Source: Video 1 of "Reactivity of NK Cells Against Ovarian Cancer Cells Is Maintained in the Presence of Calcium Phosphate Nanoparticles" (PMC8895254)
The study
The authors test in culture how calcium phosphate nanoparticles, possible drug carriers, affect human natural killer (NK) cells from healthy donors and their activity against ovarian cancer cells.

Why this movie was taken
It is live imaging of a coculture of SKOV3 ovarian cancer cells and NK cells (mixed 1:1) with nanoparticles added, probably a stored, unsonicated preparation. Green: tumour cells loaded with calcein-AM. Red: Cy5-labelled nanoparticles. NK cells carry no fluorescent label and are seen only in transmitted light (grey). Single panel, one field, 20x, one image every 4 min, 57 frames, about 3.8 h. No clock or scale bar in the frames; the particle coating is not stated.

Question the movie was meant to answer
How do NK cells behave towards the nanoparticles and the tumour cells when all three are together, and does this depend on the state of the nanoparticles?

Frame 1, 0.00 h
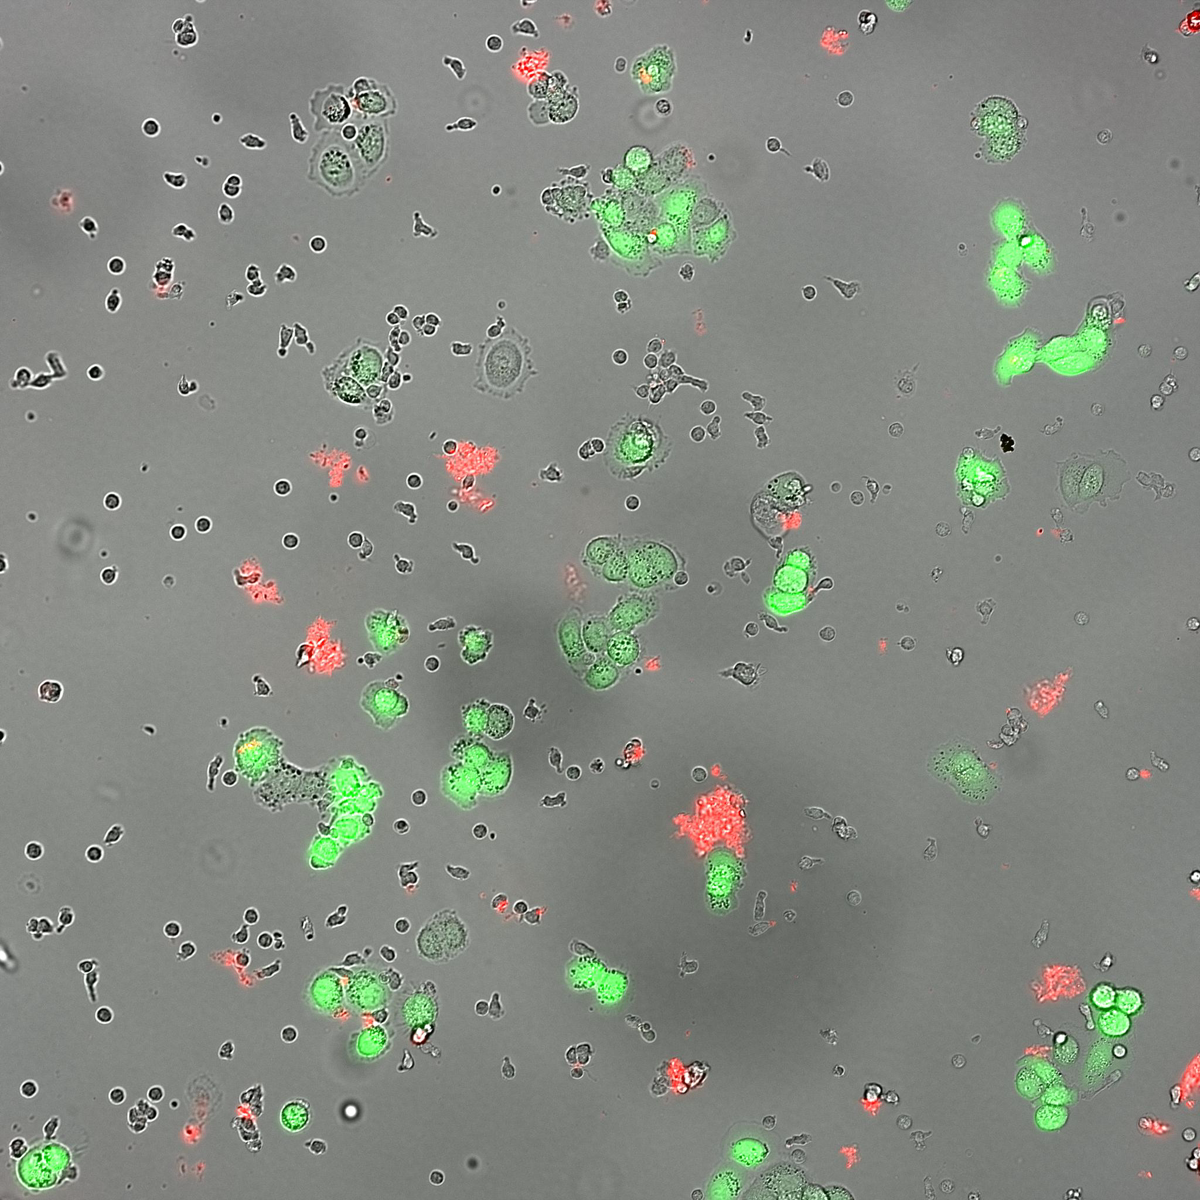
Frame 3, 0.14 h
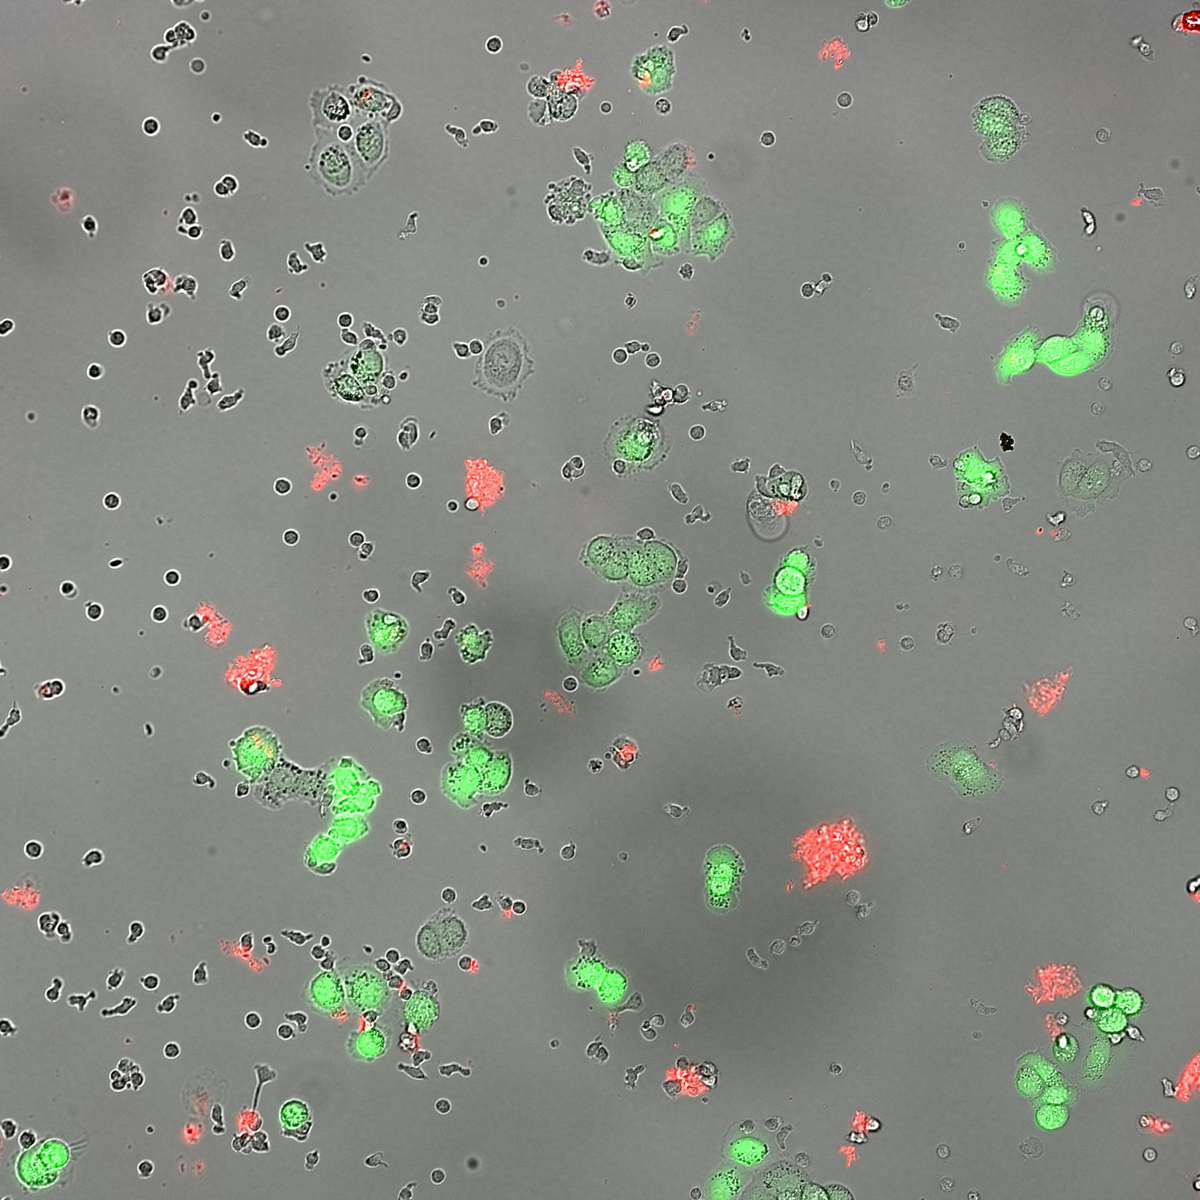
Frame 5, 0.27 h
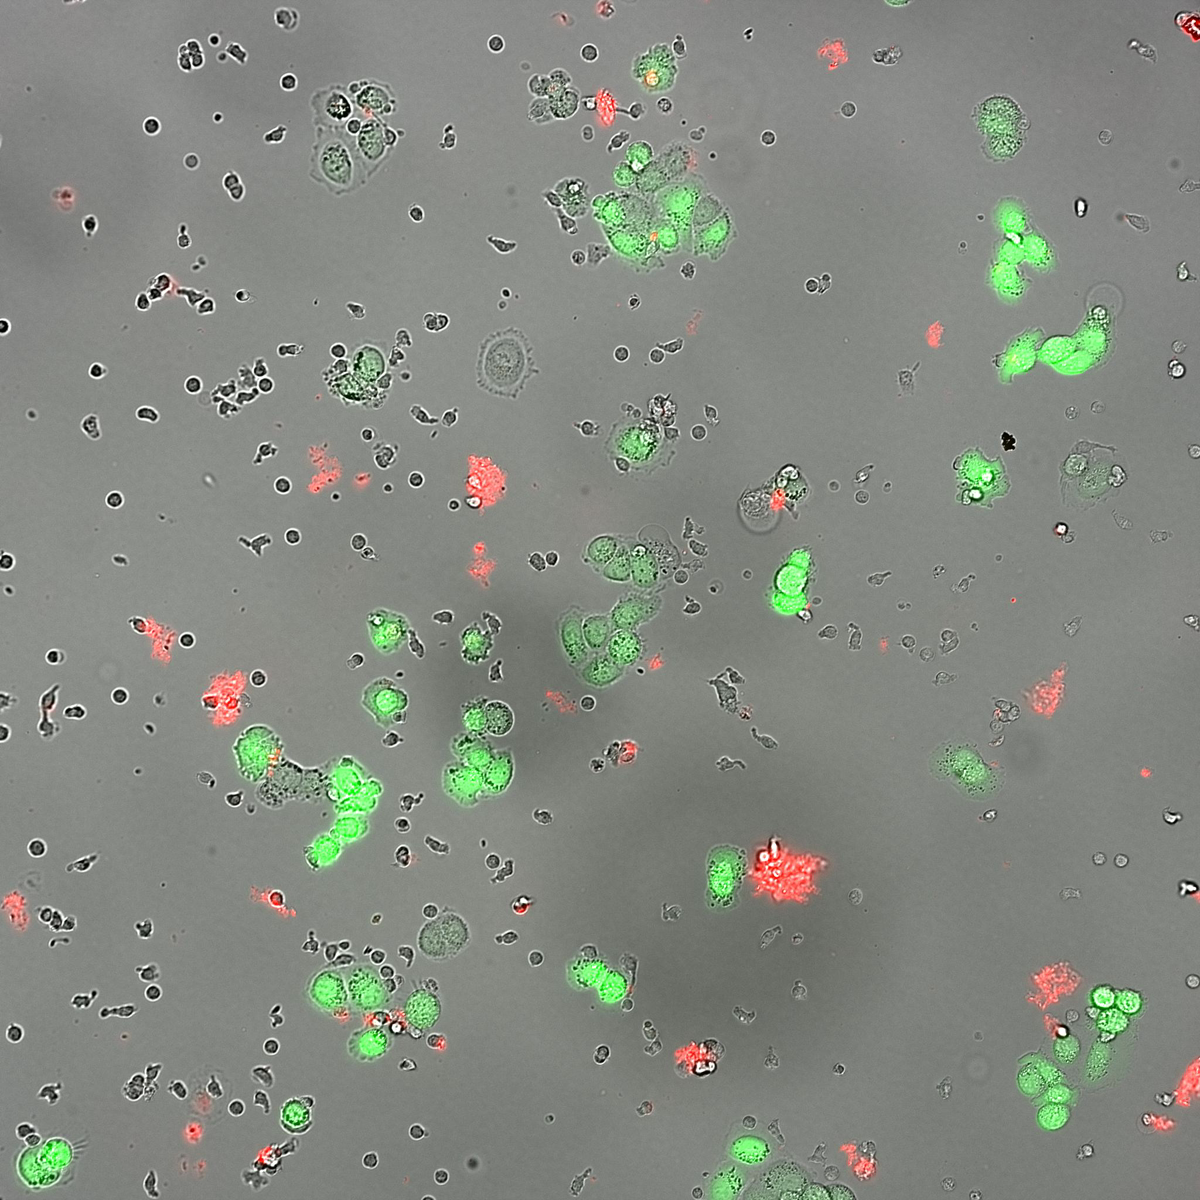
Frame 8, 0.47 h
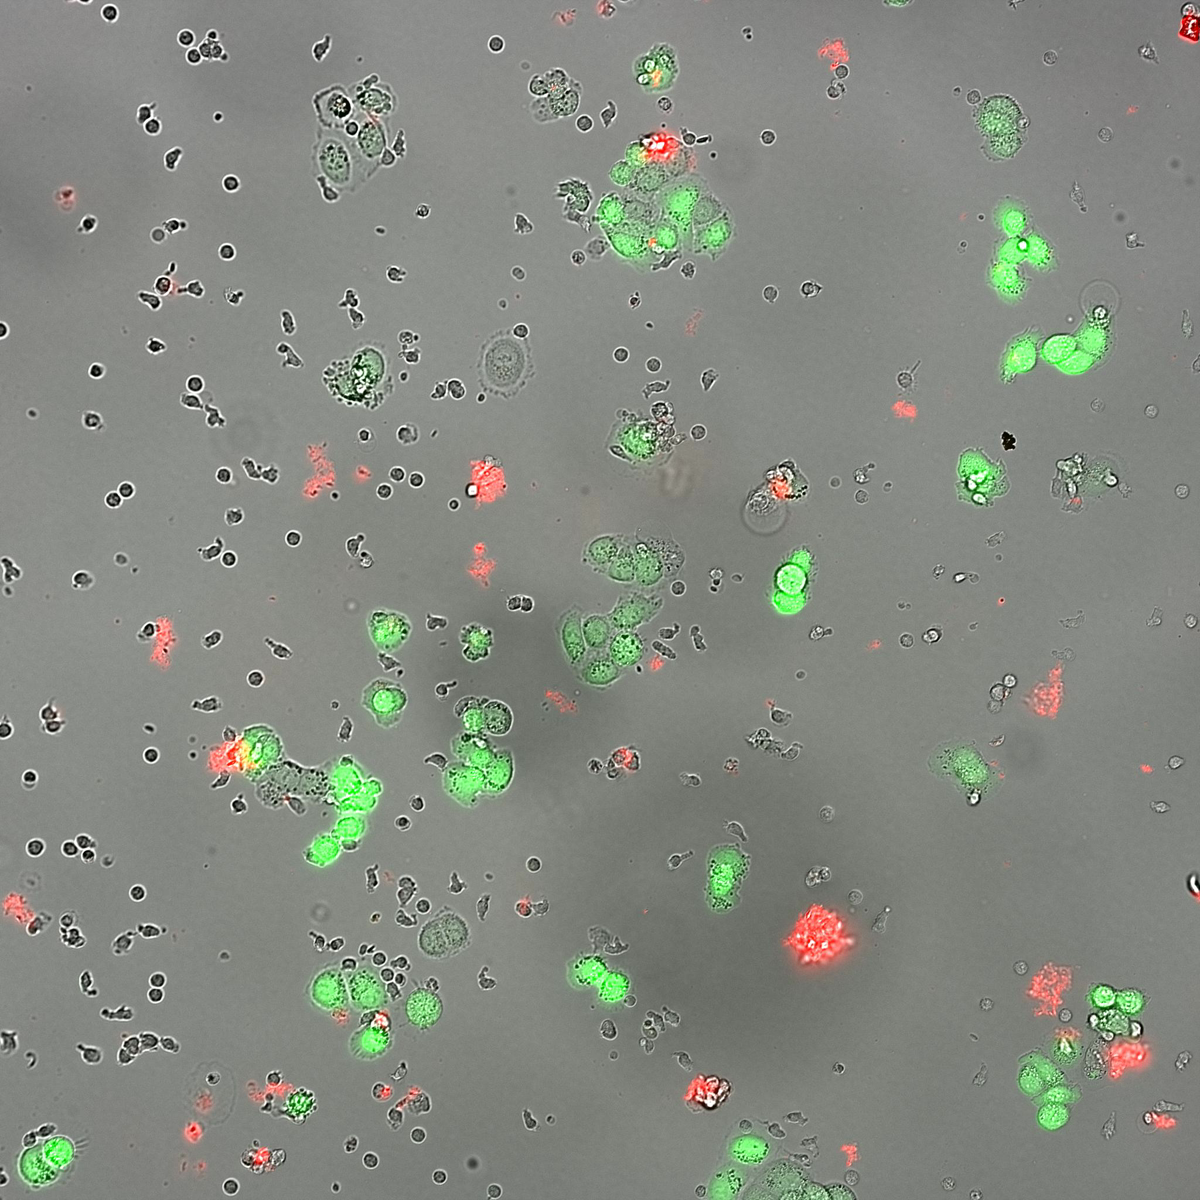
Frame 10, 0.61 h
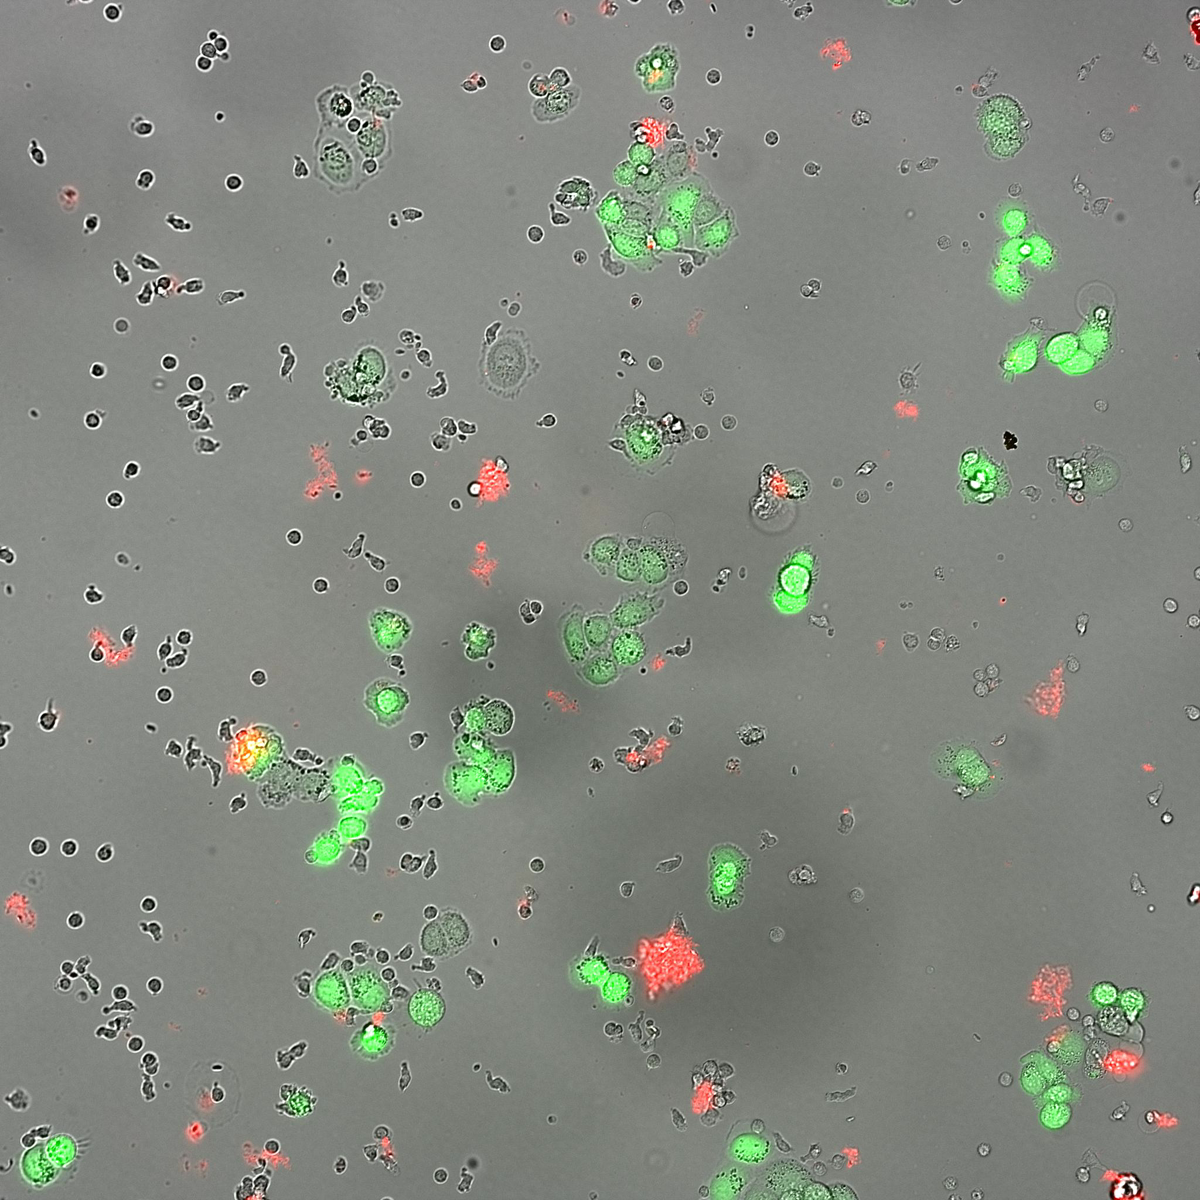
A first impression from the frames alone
The largest aggregate keeps returning to the same tumour cell, which survives every visit. By position, the tumour cell the aggregate touches at the start, the one it touches again at 0.27 h, the 'spread SKOV3 cell' it reaches at 0.95 h and the one it is bridged to at 1.36-1.90 h all look like the same cell, a link the notes do not make. Between visits the aggregate leaves in different directions, once as far as the calcein-bright pair. The cell still holds calcein at 3.80 h. Drift gives no obvious reason to return. A hidden elastic tether, attraction of the riding NK cells to this target, or a chance walk near sparse cells could explain it. If NK cells steer, the aggregate acts as a raft carrying several NK cells repeatedly to one resistant target.

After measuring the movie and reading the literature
Nanoparticle clump revisits one tumour cell by chance
A large clump of nanoparticles, probably dragged about by natural killer cells, touched one cancer cell four times in two hours and the cell survived, but a walk without any aim, started beside that cell, returns about as often.

Missing first: there is no field without NK cells, no NK label and no second aggregate-rich movie, so steering, tethering and the motor can only be inferred.

The first reader saw correctly that one tumour cell is involved. It stays in place in 57 of 57 frames, and the largest aggregate touches it four times: frame 1, frames 5-6, frame 15 and frames 21-30. Between contacts it moves up to about 150 px away, once onto a bright pair of tumour cells. It does not return in the last 27 frames. The cell keeps its shape, and its dye falls to 0.54 of the start, like cells elsewhere (0.48-0.63). Survival is seen; resistance is untested.

The count is less striking than it looks. The first contact is where the recording starts. The last follows fusion with a smaller, cell-crowded aggregate, whose cells form the bridge. Undirected walks with the same steps and start give about two contacts in the whole movie; four or more has P=0.15, and 0.35-0.39 if any tumour cell may be the favourite. Over 42 free steps there is no average heading to the cell. None of 8 mobile track segments exceeds chance. Against this, windows ending at the last contact reach P=0.04, four of 15 settings give P<0.05, and nine far steps point towards the cell (P=0.03); all were picked after seeing the data. Mild steering would also give about four contacts, so one track cannot exclude it.

What moves the aggregate is a separate question. Stage drift is excluded: 11 of 18 tracks have median steps of at most 2.5 px. Tracks with more refractile cells move more (rho 0.61, P=0.007). But edge texture shows no clear link (P=0.12), three of the 11 slow ones carry as many, and this aggregate's largest steps came when few refractile cells were on it (rho -0.27, P=0.04). Directions of the two largest rafts agree weakly (0.22, s.e. 0.12), while step lengths do not. NK cells are the likely movers, with some flow possible. No tether to this cell is visible, though filaments occur elsewhere.

The source paper prints frame 1 as Fig. 1B and says aggregates distract NK cells, but not that they move. NK cells dragging attached targets is known (PMC3945532), as is group transport of large cargo by amoebae (PMC6364505). What remains is probable NK transport of aggregates; the returns are ordinary.

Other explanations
1. NK cells steer the raft to this target (about 12%). For: the borderline counts and far-step bias above; contact through NK-like cells at f15 and f21-29. Against: no bias over all free steps; no return in the last 27 frames; it also touches the bright pair; 0 of 8 segments beat chance. A moderately biased walk gives 4-4.7 visits, so a weak bias is not excluded.
2. Convection or jolts (about 10% as sole cause of the returns; may add to the longest steps). For: steps of 112-142 px in 4 min (about 16-20 um/min), when few refractile cells were attached; directions of the two largest rafts agree weakly (mean cosine 0.22, s.e. 0.12, n=29, raft B relinked by hand). Against: step lengths of those rafts do not correlate (rho -0.10, P=0.51); other pairs in a check (A-C -0.08, B-C -0.35, from automatic links); most small aggregates stay put meanwhile.
3. Elastic tether (about 3%). For: thin filaments occur elsewhere (f18; f20). Against: none seen to this cell during excursions; radius of gyration not below the null (P=0.74, 0.29, 0.09 for f1-15, f1-21, f1-30). A filament below resolution is not excluded.
4. Different cells: excluded by position.
5. Resistant target: survival is seen, resistance is untested. One refractile NK-like cell is at its left edge from f26-27 to f57, about 2 h, without lysis, but a synapse is not shown. Killing occurs nearby: the upper pair cell drops from 8.5 to 2.7 between f16 and f17 with a free NK-like cell on it.

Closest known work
Nearest: PMC3945532 (opened, passages). Human NK cells in microwells; activated NK cells stay conjugated 65 min and attached 110 min on average, contacts are scored as killing or non-killing, and attached NK cells occasionally drag target cells along. Same: NK cells pulling an adhering object; long contact. Differs: no particles, no return to one target.
PMC6364505 (opened, passages). Dictyostelium cells carry beads on random paths and in groups move objects larger than a cell; leukocytes named as a prospect. Differs: amoebae, no tumour targets.
PMC1828617 (opened, passages). NK cells contact targets in series and most contacts kill. Differs: no particles, no surviving revisited target.
PMC8895254 (source): aggregates as artificial NK targets; no transport.
Left as new: probable transport of nanoparticle aggregates by NK cells, described in none of the papers opened. The returns add nothing beyond chance.

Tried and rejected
A check used a wrong cell centre (y 902) and gave 3 visits; redone at y 880 in checks. My first report said 8 of 15 pairs had P>0.1; the count is 6 of 15. It also said static aggregates carry few cells, from five hand-picked ones at fixed positions, one of which moved; replaced by all 18 tracks, where the link is weaker and partly contradicted. Raft B's automatic track jumps to a static aggregate at f20-25; relinked by hand from a check, the A-B cosine falls from 0.26 to 0.22. Reference region A was empty, F unstable and E noisy; none is used. The pair cell's dye loss in f11-13 is red overlap. Death of the pair's upper cell by the aggregate: rejected, the aggregate had left two frames earlier.
Not run: NK-free or bead controls, NK membrane label, other fields; none is available.

